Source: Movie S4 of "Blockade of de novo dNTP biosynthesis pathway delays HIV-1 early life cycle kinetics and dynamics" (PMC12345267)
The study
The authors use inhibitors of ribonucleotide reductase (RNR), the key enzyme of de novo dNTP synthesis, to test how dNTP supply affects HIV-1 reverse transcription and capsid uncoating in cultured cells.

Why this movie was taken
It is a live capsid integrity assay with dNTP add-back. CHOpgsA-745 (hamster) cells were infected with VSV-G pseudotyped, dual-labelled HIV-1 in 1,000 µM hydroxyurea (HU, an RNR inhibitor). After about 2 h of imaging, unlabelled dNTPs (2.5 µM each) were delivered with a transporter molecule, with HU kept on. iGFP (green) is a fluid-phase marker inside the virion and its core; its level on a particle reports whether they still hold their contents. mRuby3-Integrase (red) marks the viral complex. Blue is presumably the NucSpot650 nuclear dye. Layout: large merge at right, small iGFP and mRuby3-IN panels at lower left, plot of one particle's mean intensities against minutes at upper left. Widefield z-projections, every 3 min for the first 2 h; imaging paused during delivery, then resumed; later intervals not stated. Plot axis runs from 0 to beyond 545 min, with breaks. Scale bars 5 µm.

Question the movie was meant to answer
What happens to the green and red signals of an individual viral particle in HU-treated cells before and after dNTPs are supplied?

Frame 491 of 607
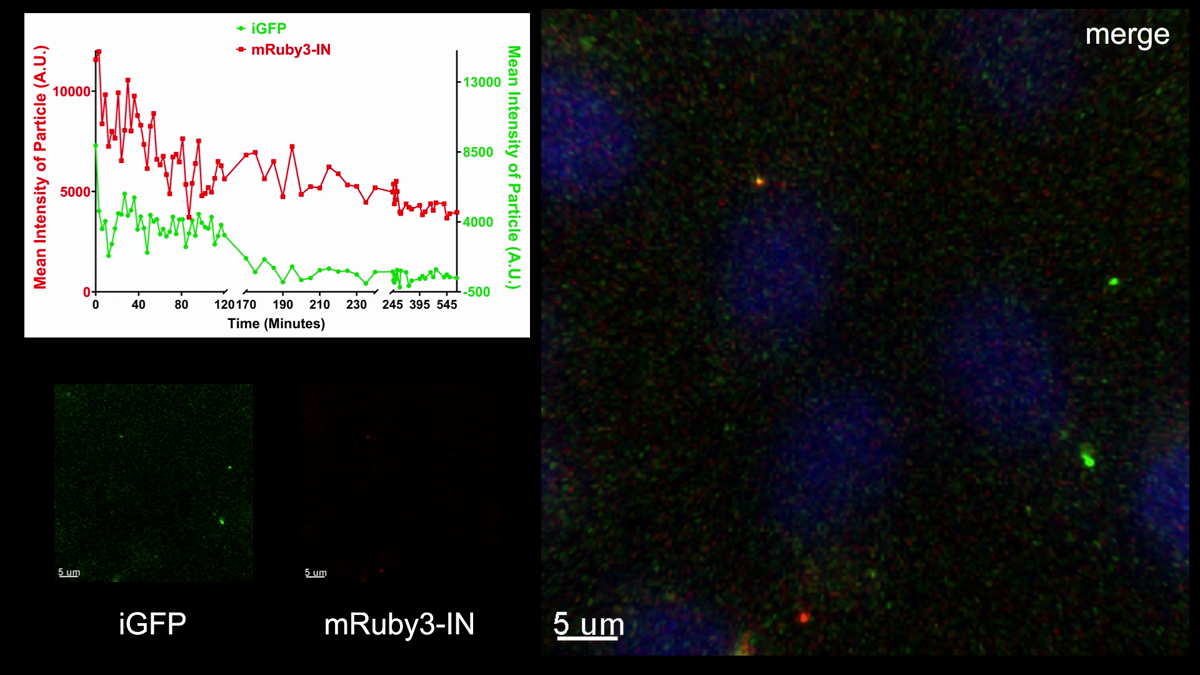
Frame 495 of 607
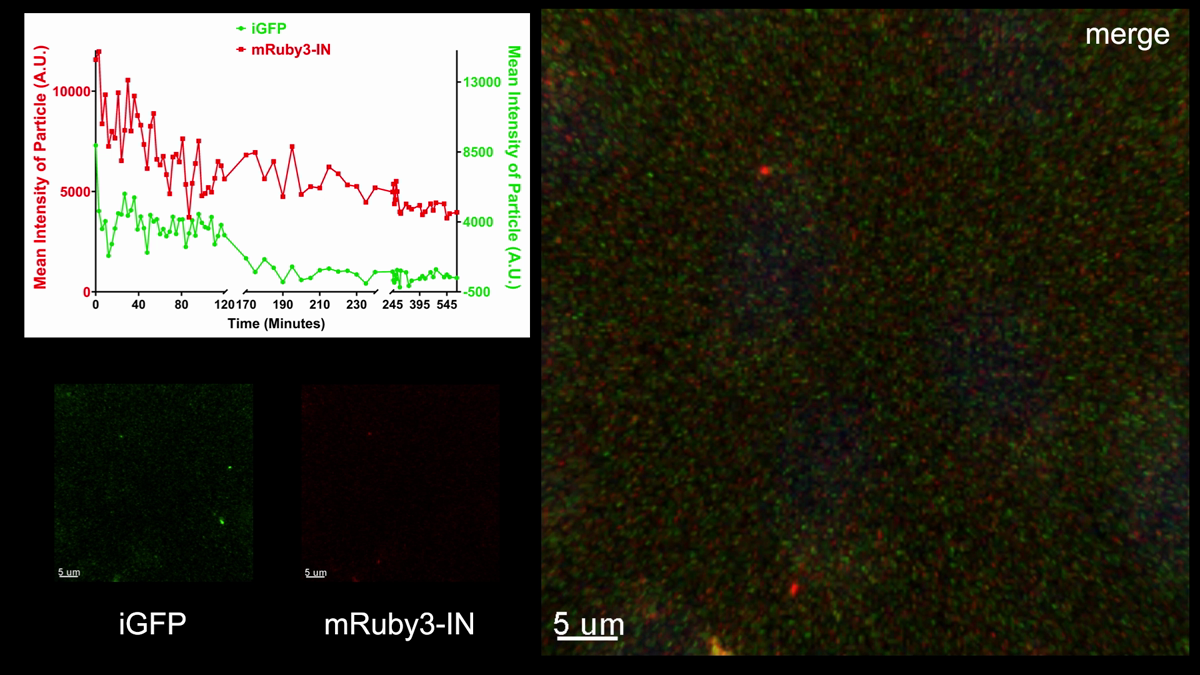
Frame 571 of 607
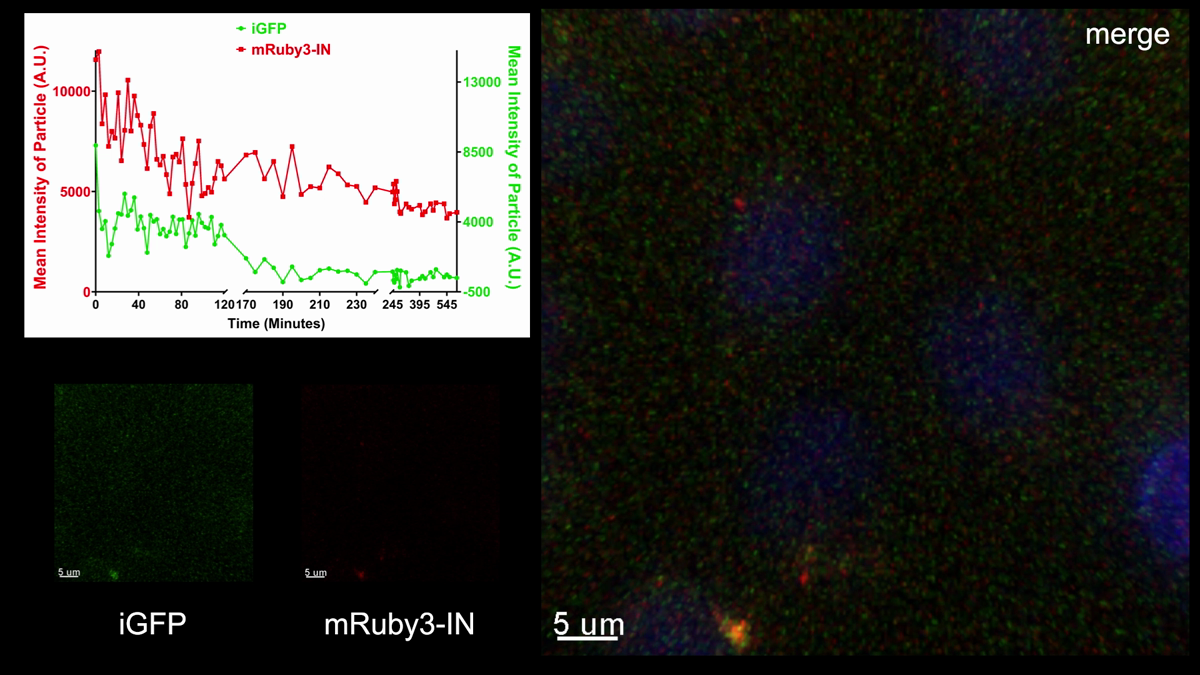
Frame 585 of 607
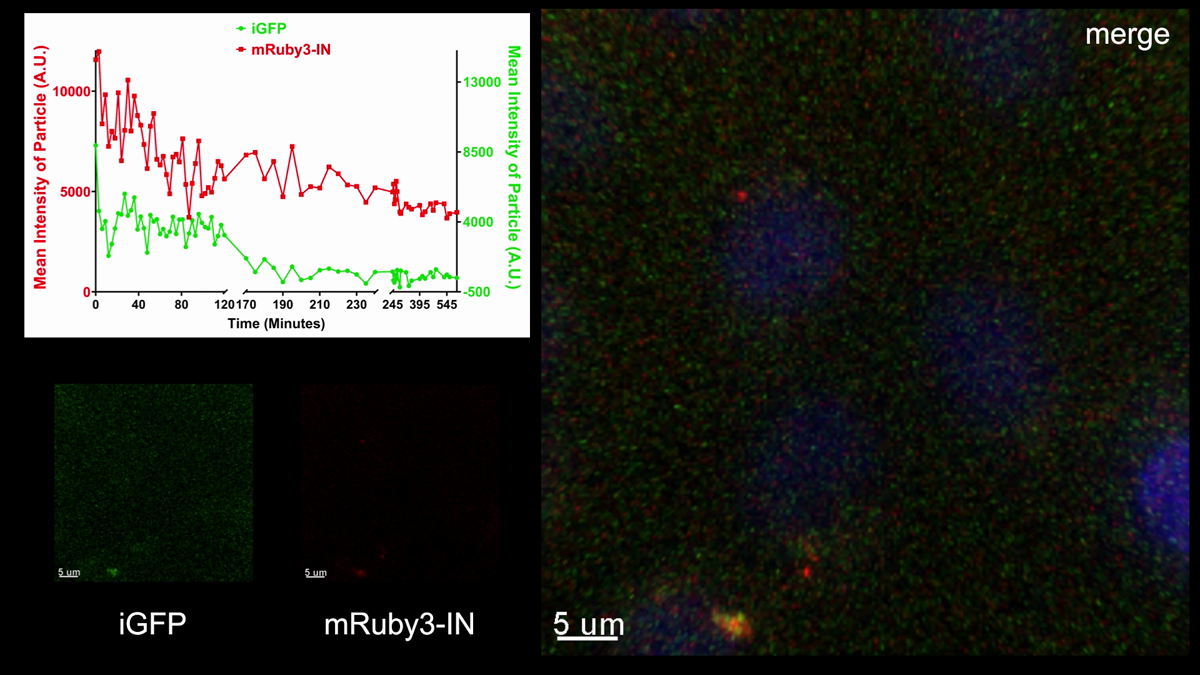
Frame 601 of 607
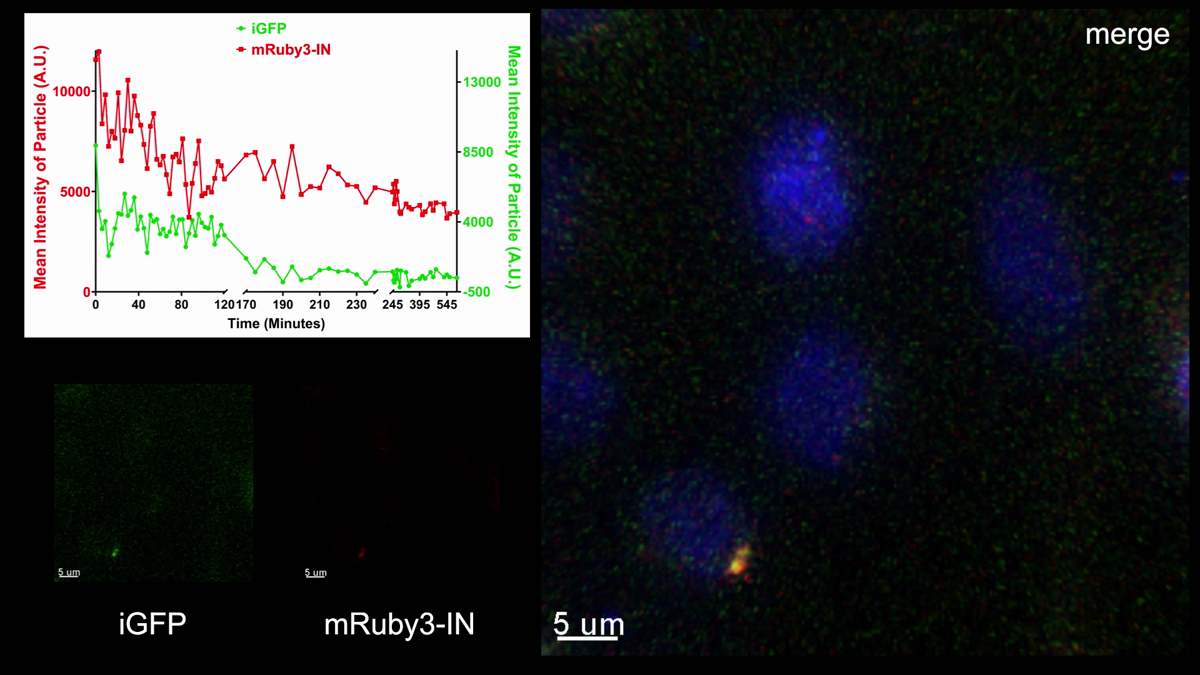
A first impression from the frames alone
The iGFP-only particles disappear in the same unimaged window as the core's iGFP loss. Seen: two iGFP-bright, integrase-poor particles, one of them apparently followed for nearly two hours, are clear at the end of the hydroxyurea phase. They are absent at the next time point and stay absent. The large dual-labelled structure remains. Inference: the delivery step may do more than supply dNTPs. A transporter or medium change could wash off surface virions, disturb endosomes, trigger fusion or promote degradation. If so, the core's loss may share a cause unrelated to reverse transcription. Movement out of view is also possible.

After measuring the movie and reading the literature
Green-only virus spots vanish during unfilmed delivery step
In one film, two bright green virus spots without integrase label vanish during the same 50-minute unfilmed step in which the followed viral core loses its green signal; such spots also dwindle in two films with no delivery step, so the coincidence alone does not show that delivery caused the losses.

The test that would decide the cause, a mock or transporter-only delivery filmed throughout, is not among these movies. What follows separates what is seen from what is untested.

Seen: in one field of the one movie with delivery, two of two bright green-only spots are lost across the unfilmed gap. At least one such spot is present at all 41 time points before it and at none of the ten displayed after it. The loss is real for any spot keeping half its brightness: pasted copies are always recovered, though fourfold dimmed ones usually are not. The field moves by under a pixel. Background about doubles, so medium or acquisition changed. The near two-hour history needs care: one spot is tracked for about 100 minutes, then must jump 6.6 micrometres to be the same one, while its partner is visible at only four time points.

Comparison: green-only spots also dwindle without delivery. In untreated cells four fall to one early, and that one lasts about 110 minutes before leaving by the edge. Under COH29 two fall to none by about 66 minutes, apart from one brief return, leaving a diffuse patch. The hydroxyurea movie without delivery has no usable green-only spot. So loss is expected in this assay, but its concentration in the gap speaks against a purely steady turnover, and measured steps take both spots out of view in at most about 9% of simulated runs.

Untested: the cause. The paper says washes bracket the delivery, which could remove surface virions. I put ordinary turnover, motion and washing together at about 65%, and a transporter or buffer effect on endosomes or fusion at about 17%. Whether the core shares a cause with these spots cannot be told: they are brighter than the core and may be unfused virions. The virus preparation contains many green-only particles. Earlier work describes content loss at fusion, endosomal dimming of unfused virions and large foci that are likely virions in endosomes.

The source partly shows this. Figure 7a has the spots before and lacks them after, unremarked; the core's loss is first seen in the first frame after the pause. Transporter alone was tested for infectivity, with no significant effect, but I found no live test of iGFP retention. Figure 5 shows cores keeping iGFP to 120 minutes without delivery and stops before the window in question.

The result is a modest point about controls: core loss coincides with a washed, unfilmed interval in which two other green spots vanish. Two spots in one field neither show nor exclude a shared cause.

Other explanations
1) Wash-off of surface or loosely held virions, ~25% (inside the 65%). For: washing stated; A newly arrived. Against: one spot moved slowly over or beside a nucleus for ~70 min; surface versus endosome not tested.
2) Transporter or delivery buffer disturbs endosomes, triggers fusion or speeds degradation, ~17%. For: 41/41 present before, 0/10 after; background changes in the same gap. Against: losses also occur without delivery (2 movies); integrase-only spot persists. Transporter alone left infectivity unchanged (Fig. 6a,b, ns), which does not test iGFP retention.
3) Image artefact (sensitivity, contrast, focus), ~6%. Against: paste-in test, registration, sharp red spots. Not excluded: a fourfold fall in green sensitivity, because the dual structure is entering from the edge and is no clean standard.
4) dNTP-driven uncoating of these two particles, ~4%. Brightness (170-186, saturated) above the post-fusion core (~106) suggests unfused or clustered virions; inferred, not tested.
5) Mixed or unidentified, ~8%.

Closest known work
Nearest opened: PMC12345267, the source; same event visible in Fig. 7a, uncounted and undiscussed. New here: only the count (2 of 2; 41/41 to 0/10), the detection limit and the comparison with S1/S3.
PMC3739801 (opened, passages): Gag-internal content marker is lost at fusion; virions that fail to fuse show slow dimming of pH-sensitive YFP-Vpr as endosomes acidify. Same: routes of losing signal. Differs: other envelopes and cells, no delivery; its content marker was iCherry.
PMC10832047 (opened, passages): large CA*/iYFP cytosolic foci read as likely nonfused pseudoviruses in endosomes. Supports identity only.
PMC5977268 (opened, passages): review; endosome-trapped virions are hard to tell from post-fusion cores.
PMC3769293 and PMC2689159 (search abstracts only): surface retention of VSV-G lentivector; degradation of internalised HIV-1.
Mamede 2017 PNAS not opened. No paper on NTP transporter and iGFP virions turned up in my searches.

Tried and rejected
Corrected from my first draft: the S1 start count is 4, not 6, after masking borders and using one threshold. Display rescaling hiding spots: rejected at half brightness or more. Stage jump: rejected (0.4 px). Both leaving the field: disfavoured (<=0.09). iGFP inset persistence at 495: a repeat of the earlier time point. S2 count: rejected, saturated red particle. Dual structure as brightness control: rejected, entering from the edge. Final points 595 and 601 are weak for local checks, nuclei having moved 35-97 px.
Measurements against my reading: 41/41 then 0/10; long-lived S4 and S1 spots; low exit probability.

